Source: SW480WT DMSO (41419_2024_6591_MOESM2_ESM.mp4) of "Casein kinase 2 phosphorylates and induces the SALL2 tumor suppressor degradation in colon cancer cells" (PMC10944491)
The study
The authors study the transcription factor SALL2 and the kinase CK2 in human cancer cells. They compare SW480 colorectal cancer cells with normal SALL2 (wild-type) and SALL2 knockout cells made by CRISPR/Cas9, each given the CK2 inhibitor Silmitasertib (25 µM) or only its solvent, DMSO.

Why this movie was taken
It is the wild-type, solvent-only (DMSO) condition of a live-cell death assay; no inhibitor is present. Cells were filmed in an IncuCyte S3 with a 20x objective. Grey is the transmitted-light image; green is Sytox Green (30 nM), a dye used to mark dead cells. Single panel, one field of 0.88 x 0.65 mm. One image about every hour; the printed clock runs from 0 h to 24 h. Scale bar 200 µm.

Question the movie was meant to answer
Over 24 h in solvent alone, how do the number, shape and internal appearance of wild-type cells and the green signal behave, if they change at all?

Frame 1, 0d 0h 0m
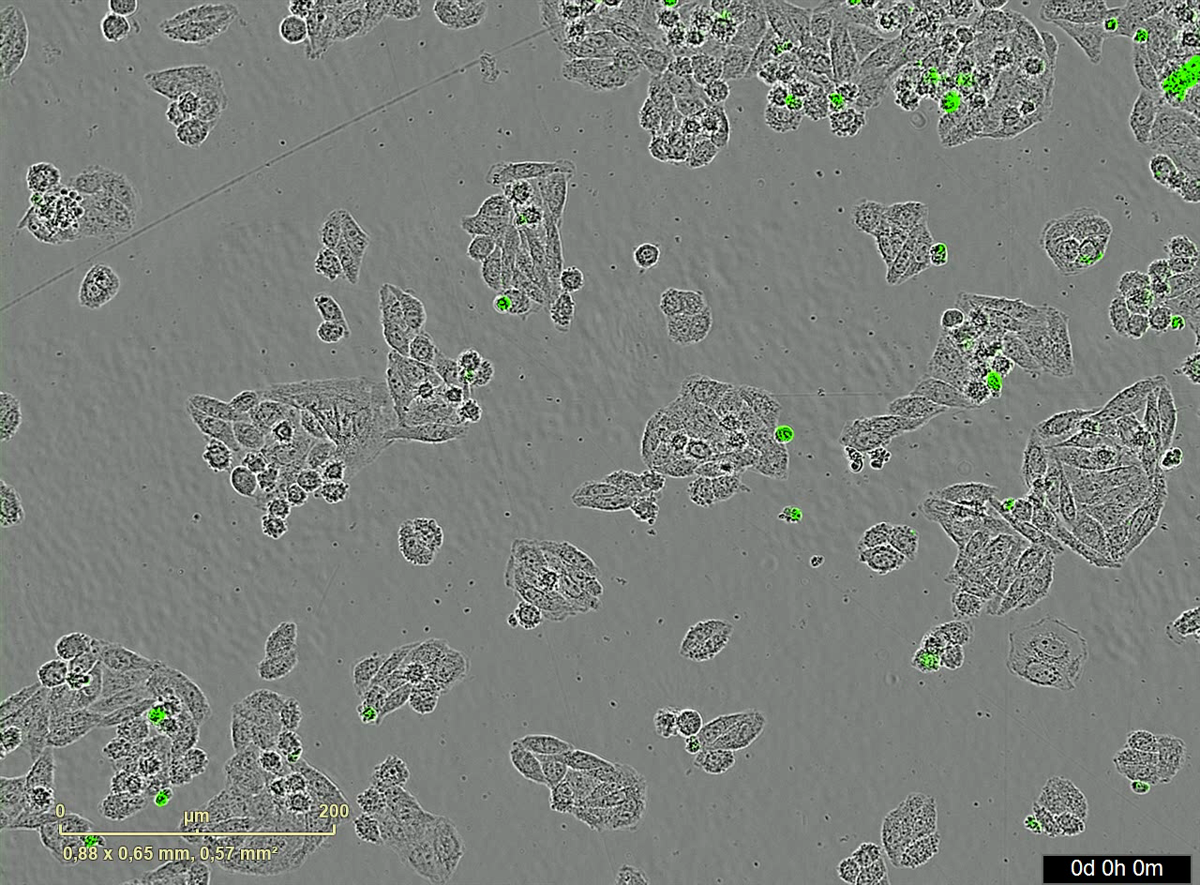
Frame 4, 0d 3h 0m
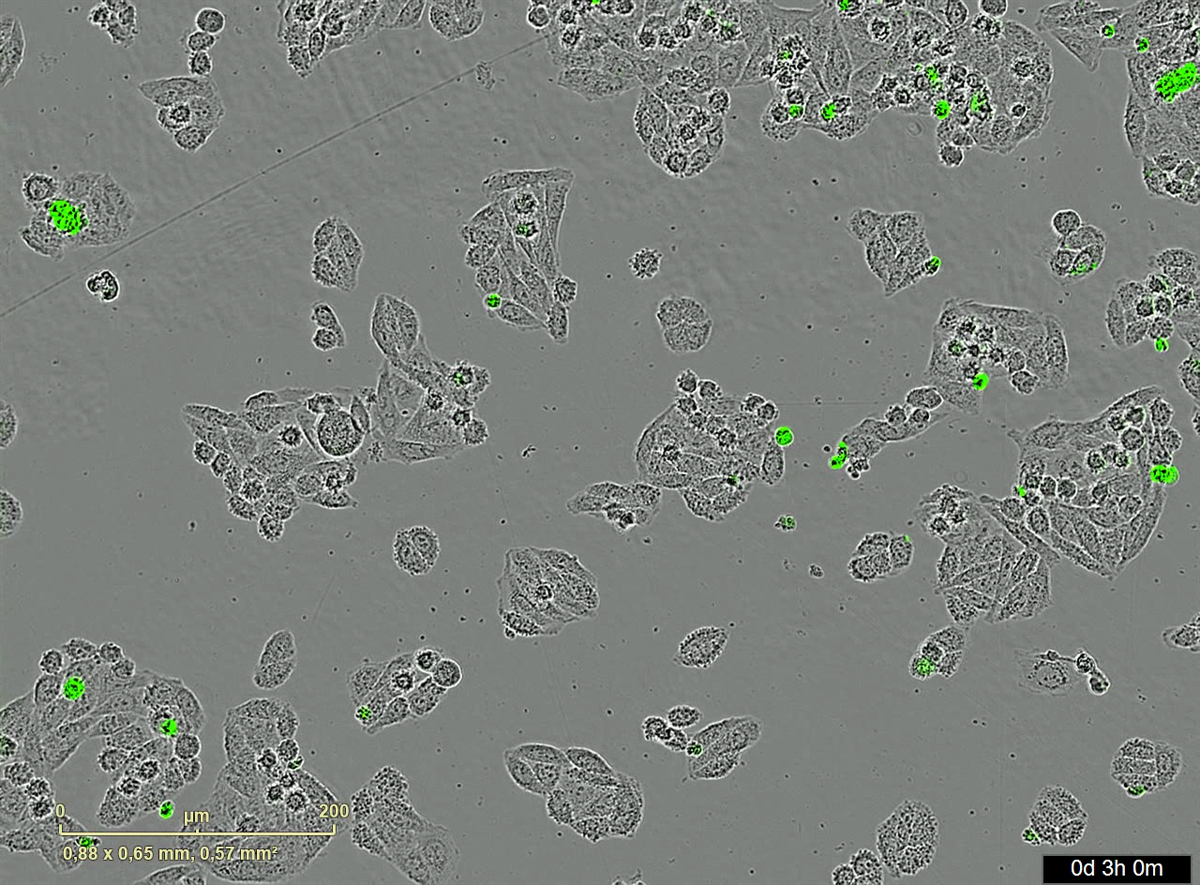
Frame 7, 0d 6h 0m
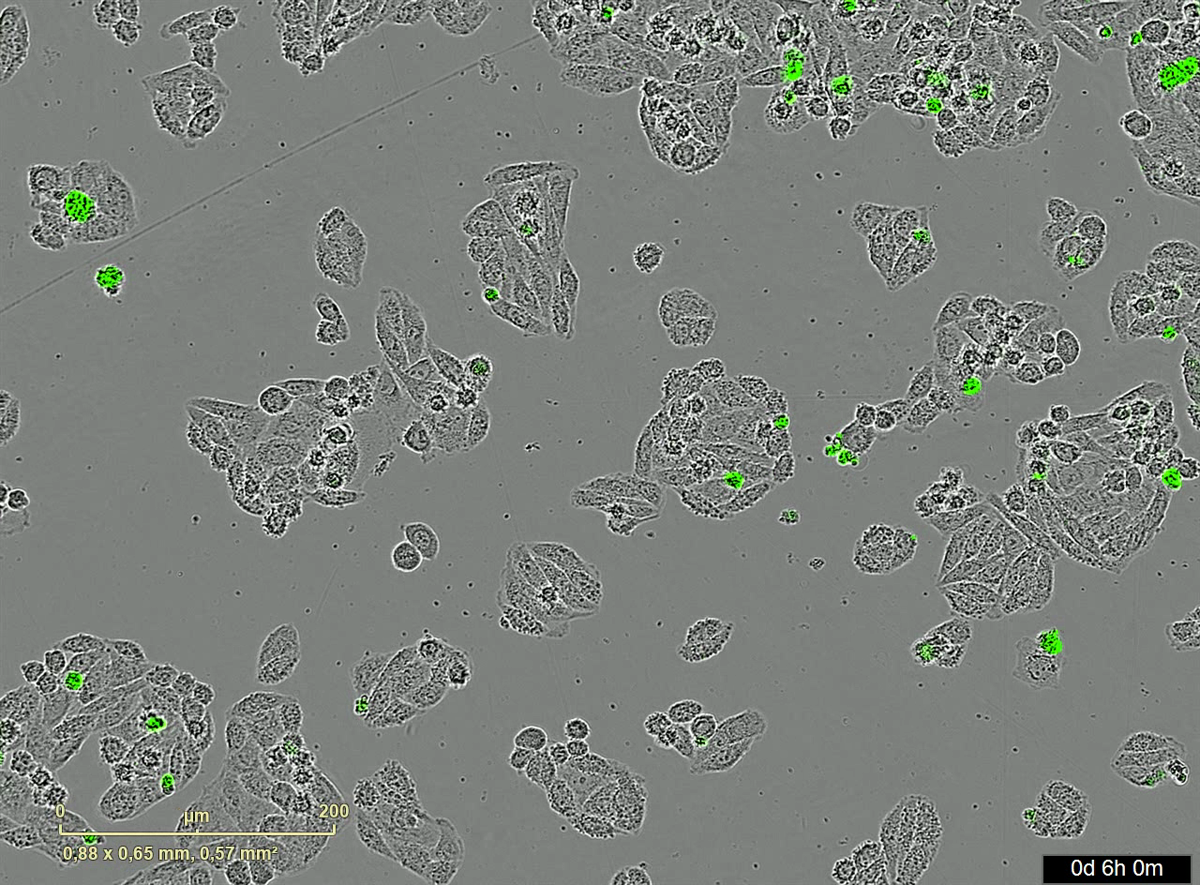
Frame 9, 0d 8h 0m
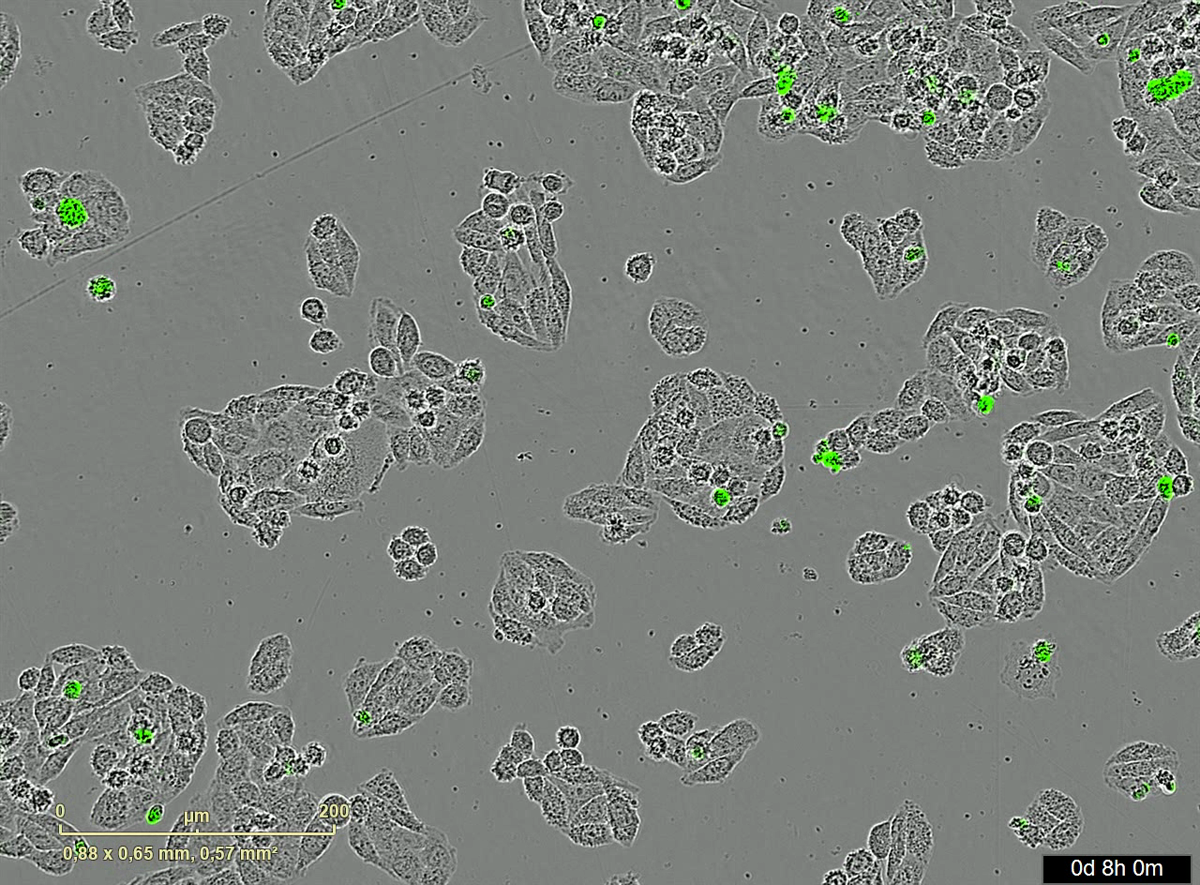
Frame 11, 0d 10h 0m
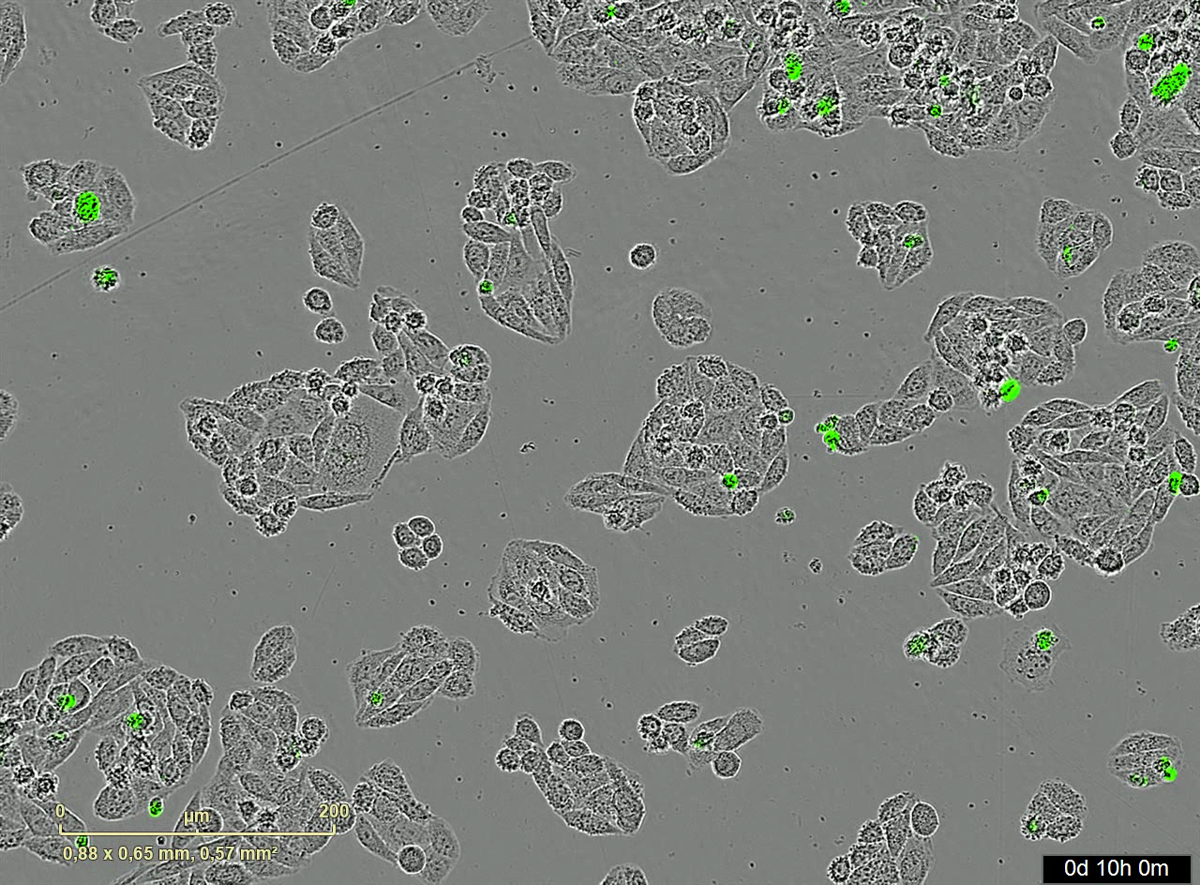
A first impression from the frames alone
A giant cell rounds up, breaks into several dye-free bodies, and a giant with several nucleus-like outlines re-forms at the same site. Seen: a very large flat cell is a big sphere at 3 h and several mostly Sytox-negative bodies at 4 h. A broad thin sheet spreads there by 6-8 h, shows at least three nucleus-like outlines around 10 h, and stays spread to 24 h while neighbours divide. Known: failed or multipolar mitosis produces multinucleate polyploid cancer cells. Inference: some products of an abnormal mitosis re-fused or never separated, and the cell then paused its cycle. A flat neighbour moving into the vacated space is the main alternative. The background does not predict this in untreated cells.

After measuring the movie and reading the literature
Giant cell breaks up; multinucleate giant follows
In one untreated colon cancer cell followed hour by hour, a very large cell rounded up and broke into several mostly dye-free bodies, and within hours a giant cell with about three nucleus-like outlines lay at the same place; whether it is the same cell is inferred, not shown.

The tests that would prove the mechanism, chromatin, spindle and membrane markers at minutes-scale intervals, cannot be run on this movie. What follows concerns one cell.

Tumour lines contain rare giant cells with extra chromosome sets. In mitosis these can split into several parts and fail to separate some of them. The sequence here is real. At 0 h a broad thin cell crossed by dark lines lies in the island left of centre. It contracts and at 3 h is a smooth sphere 34 µm across; five usable fits on other round cells gave 18-28 µm. At 4 h it is a blebbing cluster, at 5 h about five to seven bodies, some possibly neighbours. From 6 h a granular body with a thin sheet spreads from the cluster, with round bodies on top. By 9-10 h smaller flat cells are new on its left and one giant sheet holds three unequal nucleus-like outlines. Its hand-drawn area is about 2360 µm² at 8 h and 3240 µm² at 13 h; it stays flat to 24 h. Most of the site is dye-free, but one body reached about 56 grey levels, against 184-207 for dead cells. Stage jitter does not explain this.

I favour an abnormal, perhaps multipolar, mitosis in which some products separated and the rest remained or became one multinucleate cell, at about 65%. Continuity through 4-6 h is inferred. A flat neighbour or hidden cell taking the space is the main rival, at about 20%; flat neighbours stay in place and the sheet emerges from the cluster. Re-fusion cannot be separated from failed separation. The proposed cell-cycle pause is unsupported.

In the SALL2-knockout DMSO movie I followed four large spheres. One probably breaks up and is followed by a large body in the last frames; two give several bodies without a clear giant, which counts against a rule; one is still dividing at the end. They measure 26-27.5 µm, smaller than the WT sphere. The inhibitor movies are not testable. No rate or SALL2 effect is claimed.

The source paper does not mention giant-cell division in the passages, Fig. 6 or supplement legends checked; supplement images were not viewed. The nearest opened paper reports spontaneous tripolar mitosis in untreated MCF10A cells leaving polyploid progeny by cytokinesis failure; ovarian polyploid giants undergo multipolar endomitosis. What is left as new is one SW480 example of a known kind.

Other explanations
Main rivals, exclusive, with the 65% above:
1. All daughters separated and an adjacent or hidden flat cell spread into the gap: about 20%. For: hourly sampling, crowding, no continuity marker. Against: flat cells on the left keep their places and nuclei at frames 5-9, and the sheet emerges from the cluster.
2. Late three-outline sheet is several tightly packed or overlapping cells: about 8%. For: dark lines between outlines; outlines hard to read late. Against: common outer edge at frames 10-16.
3. The giant died in pieces and was replaced: about 5%. For: violent blebbing at frame 5, weak green to about 56. Against: green well below dead cells' 184-207.
4. Artefact of drift, splice or codec: about 2%. The large jump comes after the event.
Within the main explanation, failed separation, re-fusion, or uptake of a neighbouring body into the giant (weak green between outlines could be a remnant) are not distinguishable.

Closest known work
Nearest opened: PMC13325660 (passages): spontaneous multipolar mitosis in untreated MCF10A, about 1-2%; about 75% of tripolar progeny with non-chaotic copy number were polyploid, attributed to cytokinesis failure during or after tripolar mitosis, with live imaging. Same: spontaneous abnormal division leaving polyploid progeny. Differs: MCF10A, with genomics. Left as new: only the SW480 example, with a giant mother and a persistent giant after it.
PMC9957731 (opened in passages): polyploid giant ovarian cancer cells pass through multipolar endomitosis and nuclear fusion without cytokinesis; H2B/tubulin reporters. Same: giant to giant through abnormal mitosis. Differs: ovarian organoids, nuclei resolved.
PMC6721694 (opened in passages): polyploid MGC-803/MCF-7 cells from slippage, cytokinesis failure and fusion later divide multipolarly. Differs: heat stress.
Not opened, abstracts only: PMC4891019, PMC5438690, PMC5923373. Two searches naming SW480 found no live-imaging case.

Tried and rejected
Dye as lineage marker: too weak, spread over codec blocks. Automated count of giant spheres: the weak-threshold, large-radius hits are implausibly many and scattered in clusters, so treated as mostly false without checking each. Texture beside the bodies to show whether the sheet was already there: undecided. WT-versus-KO rate: not claimed, one field each. Cell-cycle pause: observation too short.

